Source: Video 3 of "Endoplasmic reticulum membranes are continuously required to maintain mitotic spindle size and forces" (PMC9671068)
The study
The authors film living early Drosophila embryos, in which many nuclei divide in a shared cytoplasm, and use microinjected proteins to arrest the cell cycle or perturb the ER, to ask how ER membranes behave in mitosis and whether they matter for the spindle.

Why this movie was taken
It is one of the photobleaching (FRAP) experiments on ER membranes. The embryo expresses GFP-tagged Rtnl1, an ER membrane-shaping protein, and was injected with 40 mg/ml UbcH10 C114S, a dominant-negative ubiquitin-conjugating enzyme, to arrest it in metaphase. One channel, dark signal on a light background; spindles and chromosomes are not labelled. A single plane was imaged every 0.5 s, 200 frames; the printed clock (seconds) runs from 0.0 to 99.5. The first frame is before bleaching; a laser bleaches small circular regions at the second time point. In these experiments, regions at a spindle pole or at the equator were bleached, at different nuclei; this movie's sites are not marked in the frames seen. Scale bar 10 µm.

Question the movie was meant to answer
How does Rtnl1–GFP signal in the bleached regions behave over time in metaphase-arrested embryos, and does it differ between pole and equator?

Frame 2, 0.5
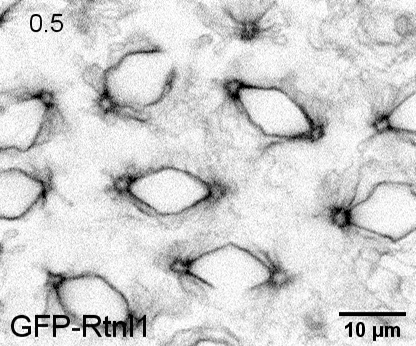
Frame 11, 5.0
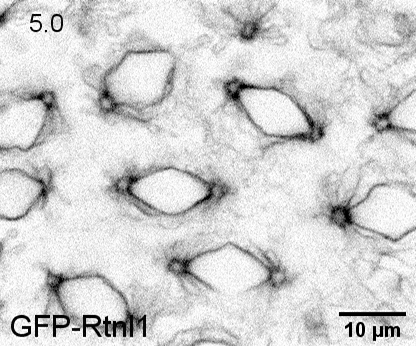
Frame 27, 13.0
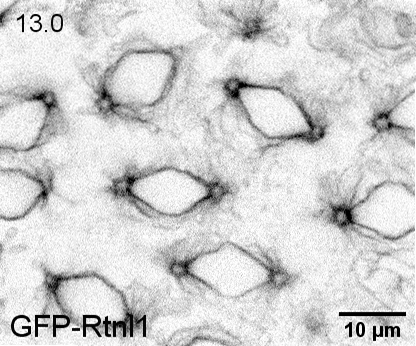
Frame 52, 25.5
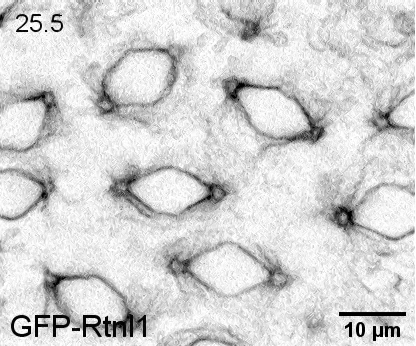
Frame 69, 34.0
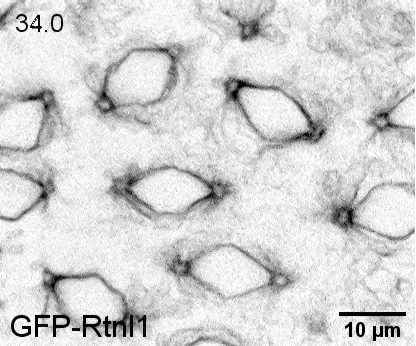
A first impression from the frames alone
A Rtnl1-rich pole refills at about the same fractional rate as the Rtnl1-poor equator. Seen: both sites regain similar fractions together (about a third by 13 s, about 60% by 46.5 s, roughly three quarters at the end), although the pole starts much denser. Established: reversible retention in a dense site usually slows its fractional exchange relative to a site without retention. Inference: polar enrichment may mostly reflect more or denser membrane there, with freely moving Rtnl1, rather than a sticky polar pool. Alternatively, richer supply through many converging strands could hide some retention. The notes also report that a lumenal marker recovers far faster, so the slow step is probably Rtnl1's movement in the membrane.

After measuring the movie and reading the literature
Bleached spindle pole and equator refill similarly
In one metaphase-arrested fly embryo, a membrane-shaping protein returned to one bleached spindle pole and one bleached stretch of spindle envelope over similar tens of seconds; the paper already plots this comparison, and it does not tell whether the pole holds the protein.

What cannot be tested comes first. Whether the pole holds Rtnl1 needs a neutral ER-membrane marker and many matched sites; this movie has one bleached pole and one bleached equator in one embryo. The only group test is in the paper, and it leans slightly the other way.

The pole starts about 4.4 times brighter than the equator. As the first reader said, both regain similar fractions: uncorrected, 0.41 and 0.34 at 13 s, 0.58 and 0.62 at 46.5 s, 0.69 and 0.67 at the end. Corrected by unbleached nuclei, fitted half-times overlap, 12.2 and 11.5 s. "Together" is a simplification. The pole leads at first in every ROI and correction, by 0.05-0.11 at 3-8 s against noise of 0.015-0.034, and reaches half its brightness at 11-12 s against about 18 s under the paper's normalisation. That is real in this pair's pixels, but one pair cannot make it a rule; pole saturation could contribute.

The paper makes this very comparison. Fig 2B reports 14.4 ± 3.2 s for 17 poles and 11.8 ± 2.1 s for 15 equators, mobile fractions 0.92 and 0.95: similar, with poles slightly slower. In interphase the order reverses.

Where does the signal come from? At the equator, neighbouring ER dims from 0.98 to 0.90 while the nucleus as a whole does not gain, so the gap fills from its surroundings. At the pole, neighbouring ER dims for about 25 s, then the nucleus as a whole climbs from 0.82 to 0.91, so signal also arrives from outside the measured area or plane. This overturned my first idea of a closed reservoir at each nucleus. Fig S2 shows lumenal ER strands around the pole in three dimensions, a plausible route.

This limits the inference from equal rates to no retention. A planar diffusion model predicts that the dense pole should refill more slowly than the equator even without retention, and more slowly still with it. The observed pole is faster than either at the rate that suits the equator. That is mildly against stickiness, but the model failed for both hypotheses and lacks out-of-plane supply, which could hide retention.

The lumenal marker recovers in about 2 s at two poles (3.7-3.8 s in the paper), but it differs in compartment and size. It does not show that movement in the membrane, rather than binding, is the slow step. A reviewer raised diffusion versus membrane motion, and the authors conceded it is undecided.

The observation is largely real and already plotted; the added inference is untested. Interest is low.

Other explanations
1. Some reversible polar retention, masked by richer supply through strands or out of plane: not excluded, about 40% (can coexist with the best reading). For: paper averages, 14.4 ± 3.2 s at poles against 11.8 ± 2.1 s at equators, and late inflow to the pole nucleus. Against: the denser pole is not slower in this pair; mobile fraction 0.92 in the paper.
2. Membrane reshaping or transport as the main process: the authors favour it; about 30%. Against it as the sole process: the equatorial outline remains while the gap fills. Not separable here.
3. Early pole lead from saturation, gamma, ROI or plane: about 30%. Against: same sign in all ROIs and corrections. For: it halves with wider discs, and it opposes the averages.
4. Large immobile polar pool: about 5%. Against: about 0.91 recovered at 97 s after same-nucleus correction. For: fitted plateau only 0.83-0.84, and 0.69 uncorrected.

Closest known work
Nearest opened: PMC9671068 (source). Same experiment, same comparison, many nuclei; what remains new is only the untested density-versus-retention inference. 
PMC2441541 (Shibata 2008; open failed; known from the source's citation and reference title): large immobile fraction of Rtn1/Rtn4a in yeast and mammalian cells, opposite to here. 
PMC6932760 (opened by keyword): Rtnl1 localisation in mitosis depends on microtubules; FRAP terms hit only references. 
PMC4331435 (keyword): Rtnl1-GFP gathers at poles after nuclear envelope breakdown; no FRAP passage returned. 
PMC6876568 (keyword): Drosophila Rtnl1 overexpression blocks lumenal exchange in muscle (FLIP); not Rtnl1 turnover at poles. 
PMC13337110 (keyword): CDK1-phosphorylated RTN4 gathers around centrosomes in HeLa cells; hits were gel shifts, not FRAP. A possible polar mechanism in another system.

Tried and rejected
Thresholded masks: equator end value dropped to 0.56, so fixed discs preferred. Two-exponential fits: pole plateau about 1.8, unidentifiable. Same-nucleus normalisation without bleach-loss correction: lower plateaus, 0.50-0.71 across discs; replaced by a check. Planar diffusion model: fits neither hypothesis at both sites (a check crashed). My earlier idea that both bleached nuclei are closed, depleted reservoirs: rejected for the pole nucleus, whose total recovers from 0.82 to 0.91.

